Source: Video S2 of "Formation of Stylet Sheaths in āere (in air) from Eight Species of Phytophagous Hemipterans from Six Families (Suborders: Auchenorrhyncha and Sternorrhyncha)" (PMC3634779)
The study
Plant-feeding hemipteran insects pierce plants with a bundle of fine mouthparts (stylets) and, in plants, secrete saliva that hardens into a sheath around them. The authors cage several species in "mock feeding chambers": Petri dishes sealed with one stretched layer of thin film (plastic wrap or Parafilm), with no plant or diet and only air on the far side.

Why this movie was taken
It records the cotton/melon aphid, Aphis gossypii, in such a chamber. It has segments of two individual aphids, filmed by stereomicroscopy without stains or fluorescent markers; colours are those of ordinary light. Which film was used here is not stated. A red clock is printed at top right (00:00:01 in the first frame, apparently h:min:s); whether it runs continuously across segments is unsure. Scanning electron micrograph material is also included, and a credit text closes the movie over a darkened micrograph (x9.98k, scale 5.00 µm). No scale is given for the live footage.

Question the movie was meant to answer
What do the aphids do with their mouthparts at the film, and does anything appear on its far side; if so, when and in what shape?

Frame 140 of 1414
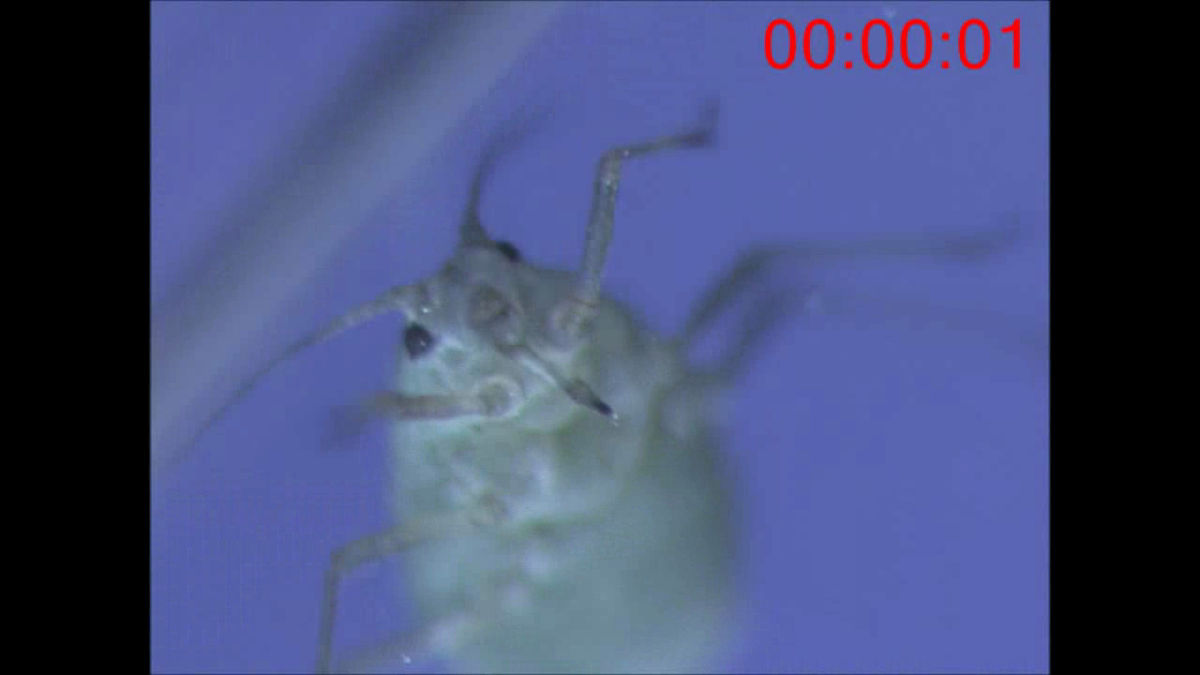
This cotton aphid is seen from below, through the film it is being offered in place of a leaf. Its rostrum, the jointed labium, runs back from the underside of the head between the forelegs and ends in a dark, probably more heavily hardened tip. In aphids the labium is a guide rather than a piercing tool: its groove holds the stylet bundle, two mandibular stylets around two interlocked maxillary ones that enclose separate food and salivary canals. In other aphids a probe starts with a small flange of gelling saliva on the surface, which steadies the stylets; the sheath then grows drop by drop, each drop setting before the stylets advance through it (PMC3462764). Watery saliva is released separately.

The opening title says that the film is kitchen plastic wrap and that a sheath forms in air across it. The film supplies a surface but no cell walls, sap or tissue beyond it, so the experiment asks whether contact and piercing are enough to trigger sheath secretion, and what form the saliva takes in air.

At this moment the aphid has its legs spread and its labial tip directed to the film, so the probe may already be under way. A minute bright point, with a fainter one beside it, lies at the tip as soon as the picture is bright enough to show it. It could be a flange or first trace of sheath, the emerging stylets or merely a glint. The title claims secretion, but its start was not filmed and penetration is not visible.

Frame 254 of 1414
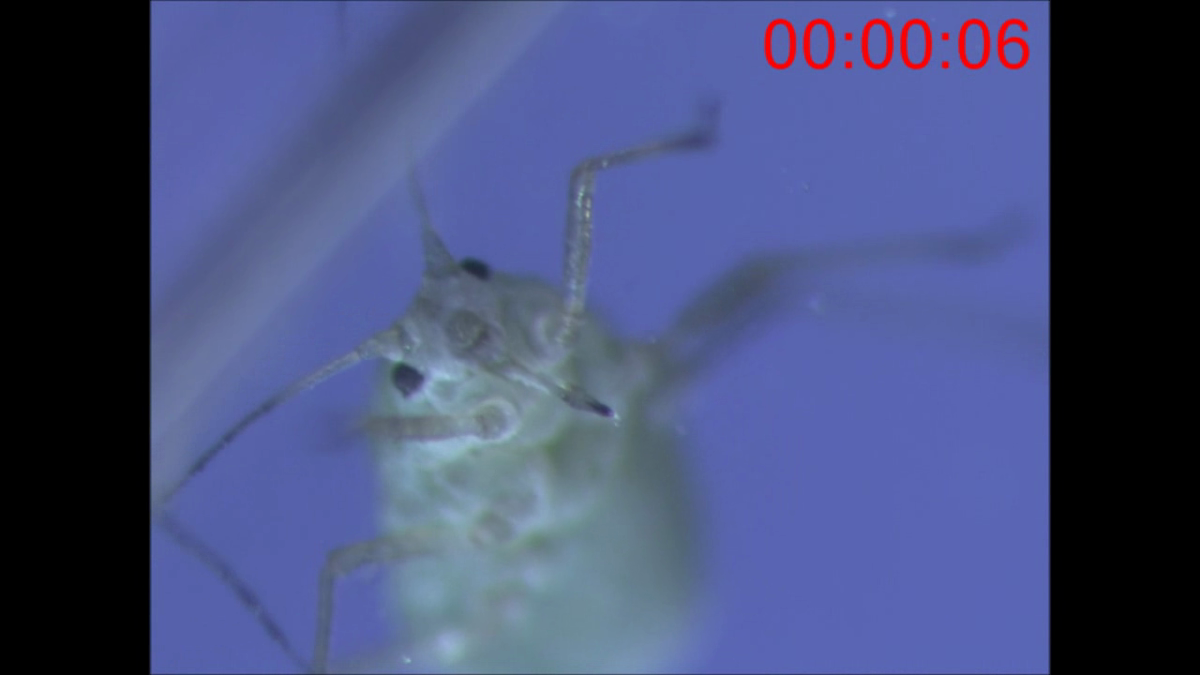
The aphid keeps its labial tip planted at one spot on the film while the rest of its body swings around it, just as a neighbour reaches it. For about five seconds it hardly shifts except for an antenna. Then a dark-banded appendage, probably a neighbouring aphid's antenna, enters beside it together with a blurred leg, and within the next half second the head and thorax swing away from the tip side. The neighbour appears slightly before the swing, so the movement is probably a response to touch, vibration or odour from it, although contact itself cannot be confirmed.

The labium tilts by roughly ten degrees, but its dark tip and the visible foreleg tarsus stay where they were. This supports the reading that the tip is pressed against the film, perhaps held by the stylets or by a little gelled saliva; simple pressure from the legs and labium could also explain it.

The bright point stays at the tip as the labium turns, making a chance glint somewhat less likely. Its contrast varies by no more than about a fifth with no steady rise, so no sheath building is visible yet, and penetration remains unproven.

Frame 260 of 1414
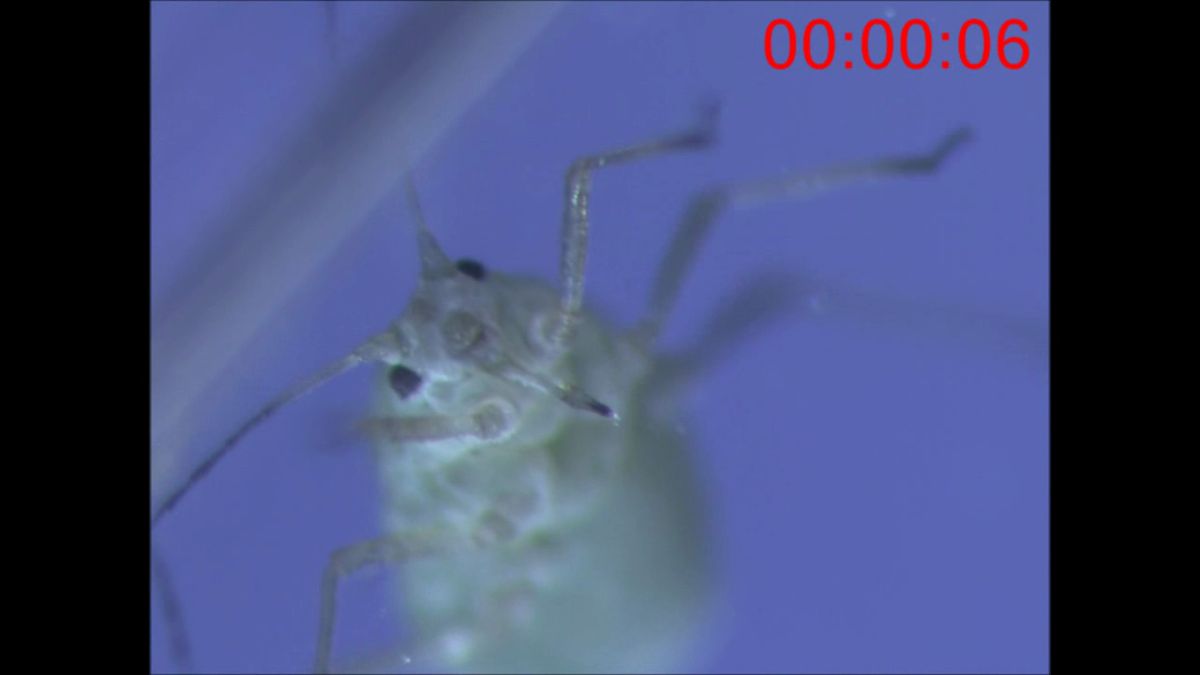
The aphid is resetting its stance around a fixed labial tip. Within a fraction of a second, one leg, probably the middle leg on the labial-tip side, separates from the hind leg it overlapped, swings toward the head and comes into sharper focus as it nears the plane of the mouthparts. Its tarsus ends up extended near the planted foreleg, perhaps touching the film, although contact cannot be confirmed.

The head barely shifts and the foreleg holds its place, so this is a single-leg adjustment rather than a walking step. The aphid is probably restoring its support after the body swing. A wider, firmer footing would help resist the reaction force when the labium presses on the film or the stylets are pushed out. With the neighbour's appendage still beside it, bracing against or preparing to leave the intruder would look the same.

The bright point at the labial tip keeps its place and extent and at most begins to brighten in the last view, too little to count as new evidence of penetration or saliva release.

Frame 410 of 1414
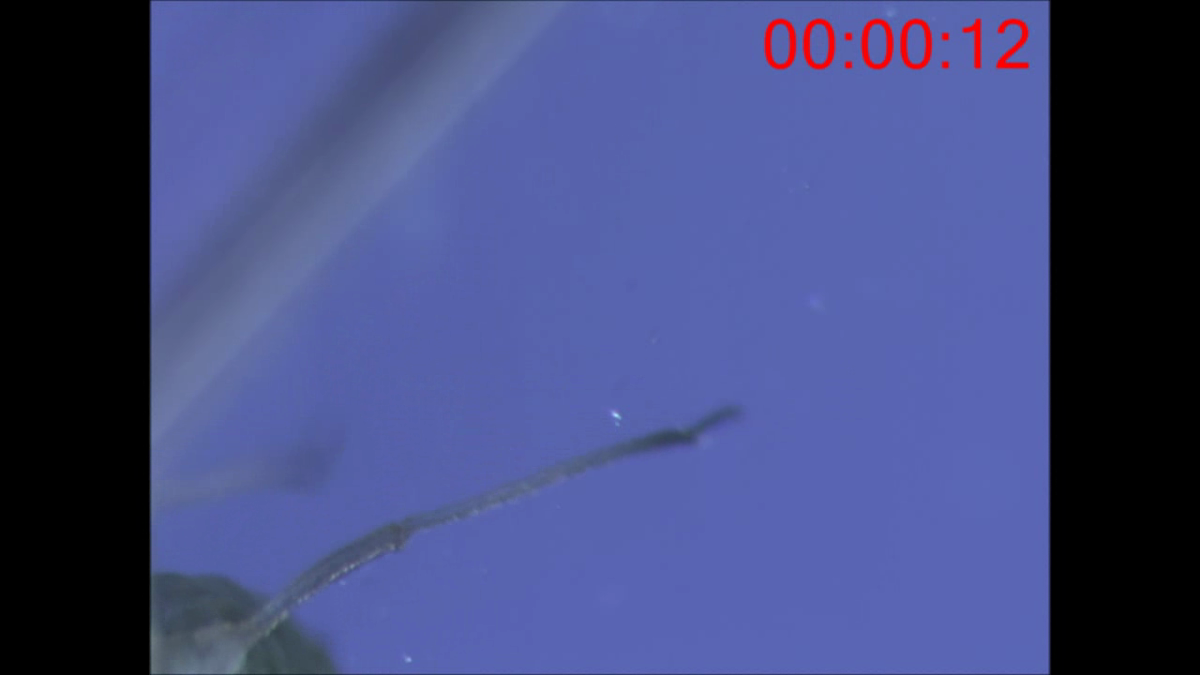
The aphid ends this probe and walks off, leaving the bright point on the film. First, at about 6 s, the end of the point nearest the labial tip brightens: its contrast nearly doubles within half a second and stays high. The labium is tilting then and the dark edge of its tip draws back very slightly, so a previously covered end may simply have been exposed; a little fresh saliva is possible too.

Meanwhile the neighbour brings its head up to the first aphid's antennae. Just before 8 s the labial tip comes away while the point stays put. The labium is carried back beneath the thorax as the legs step, and by 12 s little more than the hind end remains in view. Since the neighbour's arrival precedes the withdrawal, disturbance is a likely reason for leaving, though lack of plant cues could also contribute.

The point is therefore not the stylets or a glint on the labium. It is probably gelled saliva: in the same study's psyllid movie, material captioned as the first sheath secretions is a similar bright reflection at the labial tip that stays when the labium leaves. It remains visible across a passing hind leg, so it lies between leg and observer, on or in the film. Whether it is flange or sheath cannot be told. Similar specks lie elsewhere, so a pre-existing particle remains possible.

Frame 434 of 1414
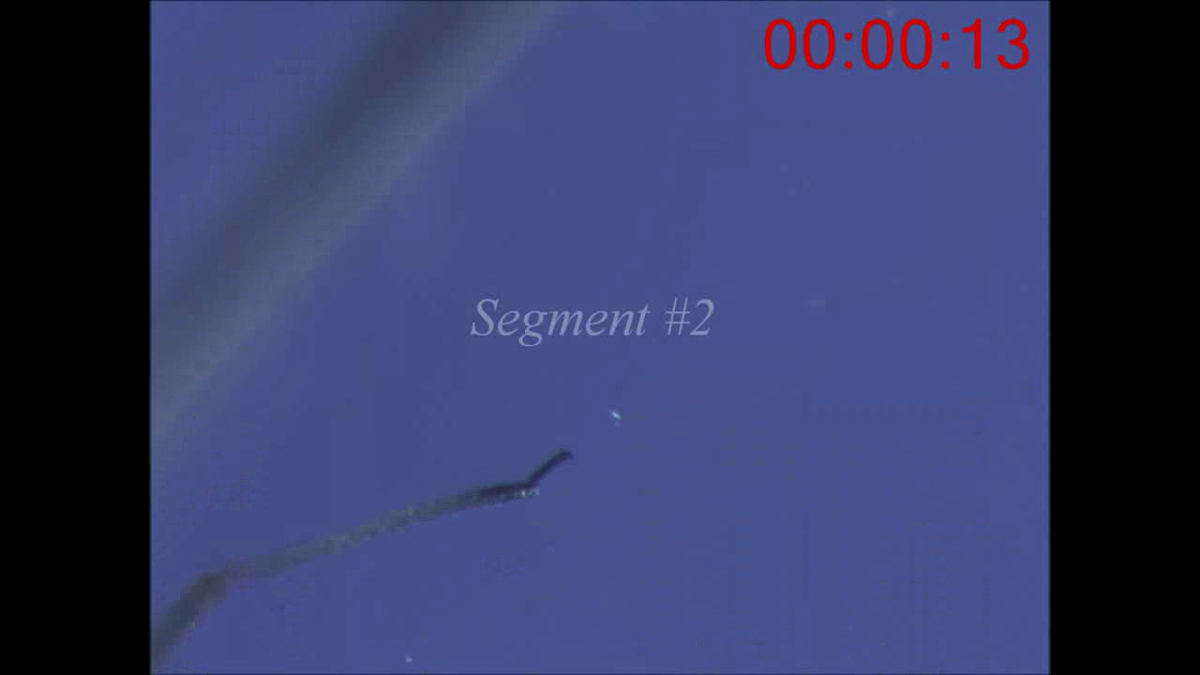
The first aphid completes its departure, and its trailing hind leg shows one full step. The tarsus, blurred and stretched out beyond the bright point at 12 s, is drawn in toward the body with the knee flexed and comes down in sharp focus, probably on the film. It then holds that spot while the body moves out of view and the knee opens from roughly a right angle to nearly straight. This is swing followed by stance, with the foot gripping while the body travels past it. Smooth film gives claws little to hook, so adhesion probably helps; other aphids use soft pulvilli at the tibia-tarsus joint.

The point is unchanged throughout. With the mouthparts gone it neither spreads nor shrinks, as expected of set saliva but equally of a solid particle. A title for segment 2 now appears, so the first segment closes without demonstrating piercing or a sheath beyond the film.

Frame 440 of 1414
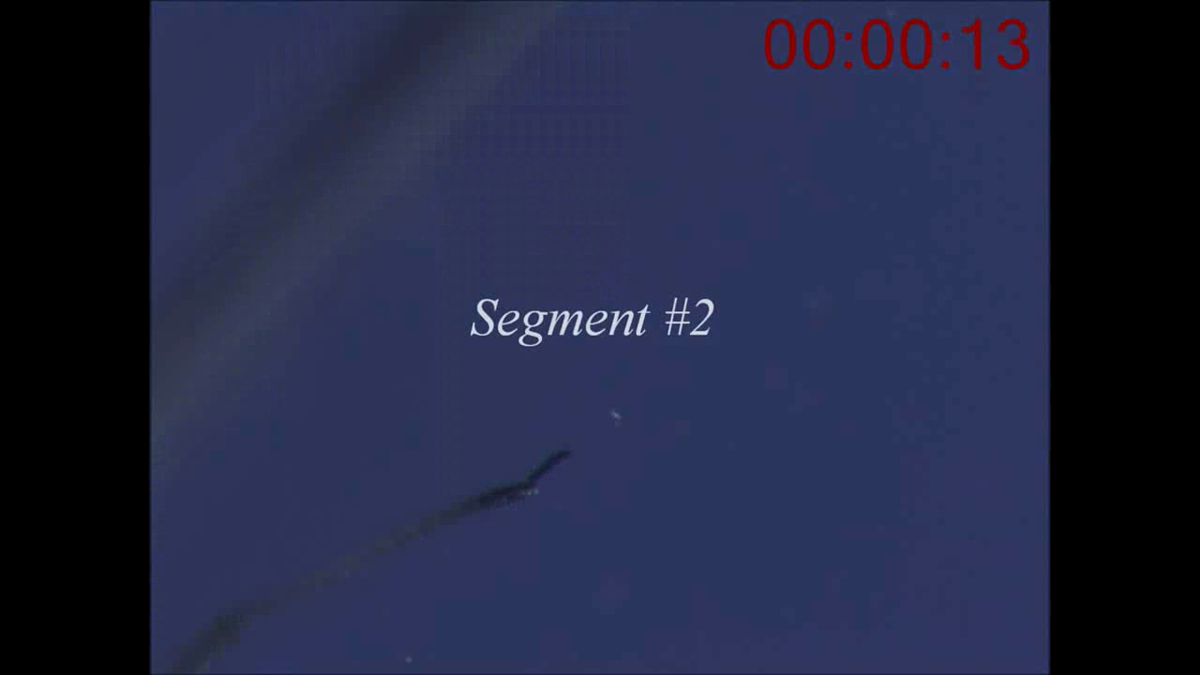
The first aphid is still in the stance phase of its departing step. Its tarsus and the tip of the tibia hold their place while the knee is carried a little further away with the body, so the tibia swings through several degrees around the planted foot. The short tarsus keeps its own angle, so the rotation occurs mainly at the tibia-tarsus joint. That fits a foot still gripping the film while the body moves on, with the flexible joint probably letting it stay in place as the leg's angle changes. Whether claws or adhesive pads provide the grip cannot be told here.

The presumed saliva deposit keeps its position and shape; its dimming comes from the video fade, not from drying or dissolving. The interval adds a detail of walking but no evidence of piercing or secretion, so that question passes to the second segment.

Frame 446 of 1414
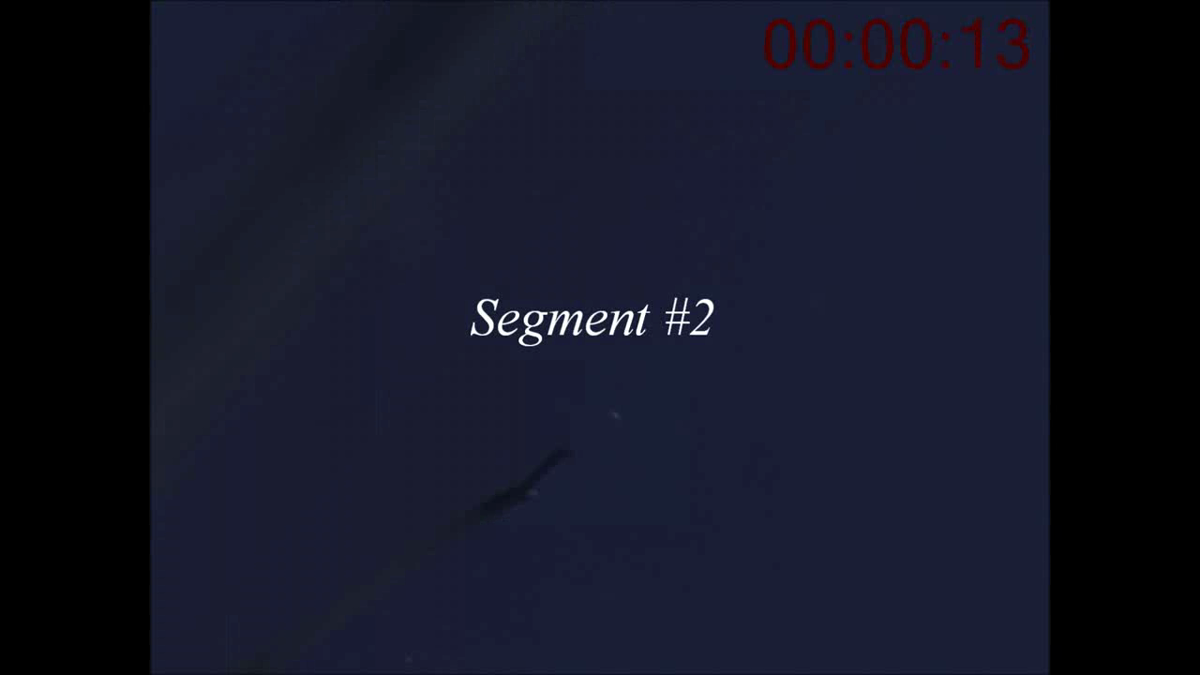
The first aphid is still walking away, and its trailing leg continues the same stance phase. The tarsus keeps its place and angle on the film, while the body draws the knee on and out of view. The tibia therefore swings roughly another ten degrees about the foot, mostly early in this fraction of a second, and comes nearly into line with the tarsus. The tibia-tarsus joint is straightening, which supports the earlier reading that this joint lets the foot stay attached as the leg angle changes. Much of the straightening may be passive, driven by the other legs moving the body, but active extension would look the same. Lift-off has not begun, so how the foot releases its grip is not shown.

The presumed saliva deposit does not move or visibly change shape as the video fades. It gives no new evidence of piercing or sheath formation before the second segment.

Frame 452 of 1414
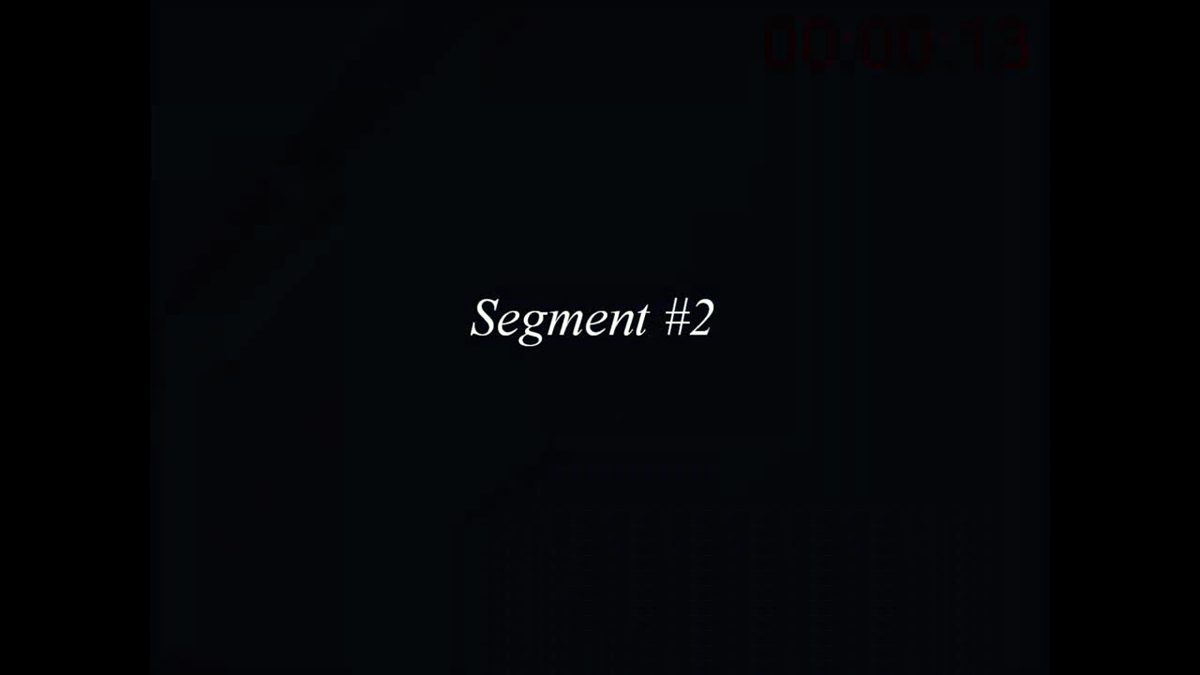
The first aphid shows no further visible behaviour before the fade to black ends its segment. Its hind tarsus is still planted at the same place and angle for as long as it can be made out, so the stance phase had not ended and the release of the foot goes unrecorded. The presumed saliva deposit also stays put until it is lost in the dark, and its disappearance says nothing about drying or dissolving.

The first segment thus shows a cotton aphid holding its labial tip at one spot for several seconds, being approached by a neighbour, then leaving with a tiny bright particle remaining there. Its title credits it with a sheath formed across plastic wrap, and the particle fits a little gelled saliva. The particle was present from the start of the clip, and its one brightening came as the labium tilted, so neither stylet penetration nor the start or growth of a sheath can be read from it.

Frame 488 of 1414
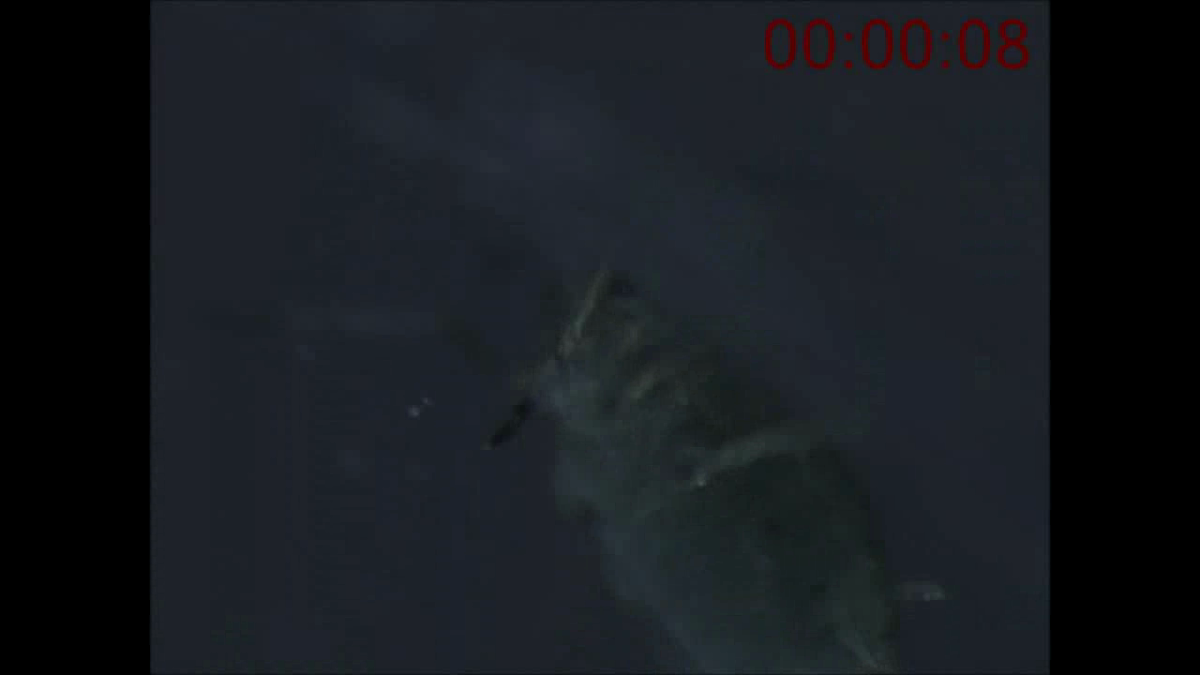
The second segment introduces another cotton aphid, probably also seen from its underside, since a leg crosses in front of the abdomen. A dark, narrow appendage tip projects beside the head, continuing a paler, jointed stretch. This could be the labium with its hardened tip, as in the first animal, but a foreleg with a dark tarsus would look similar while the image is still fading in. If it is the labium, its forward and sideways reach suggests that the aphid is placing it on the film, whereas a walking aphid usually carries it folded beneath the thorax.

A faint bright point can already be made out at that tip despite the darkness, so any contact or secretion that produced it began before the filmed part. Whether it is stylet, saliva or highlight is not established. Two brighter specks lie clear of the tip and cannot be assigned to this aphid. The clock now reads 8 s, after 13 s before the title, so it does not run on between segments, and how long this animal has been in position is unknown.

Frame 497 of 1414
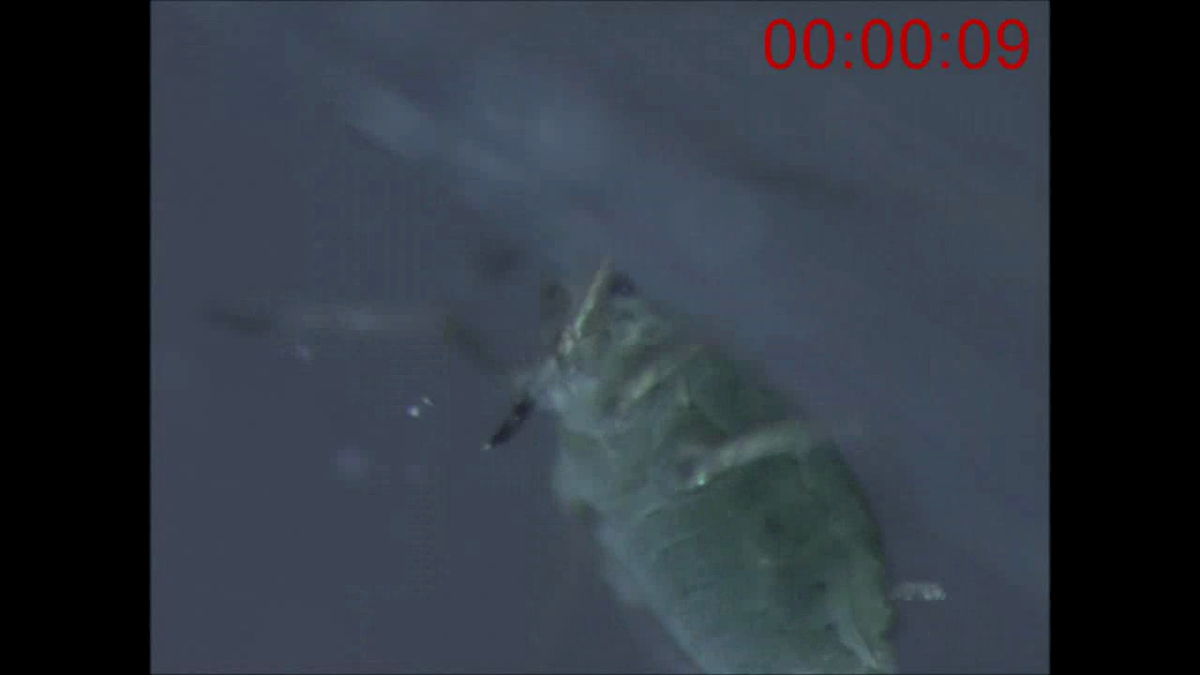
The second aphid holds still with what is now more clearly its labium extended to the film. With the fade-in nearly complete, the dark tip can be followed back to a pale, jointed stretch beside the head, the same arrangement as in the first animal, so labium is now a better reading than foreleg, though not certain. The tip is about as sharp as the specks nearby, which probably lie on the film, so it is likely at or near the surface.

Over this second or less, neither the tip, the body nor the leg across the underside changes position; the image only brightens. Such stillness suits a planted labium, and in plant probing aphids typically stop walking while the stylets are inserted, but so short a pause could be rest.

A minute bright point sits at the very tip, as in the first aphid. It could be a little gelled saliva, emerging stylets or a highlight. It was already faintly present during the fade, so it is not evidence of new secretion.

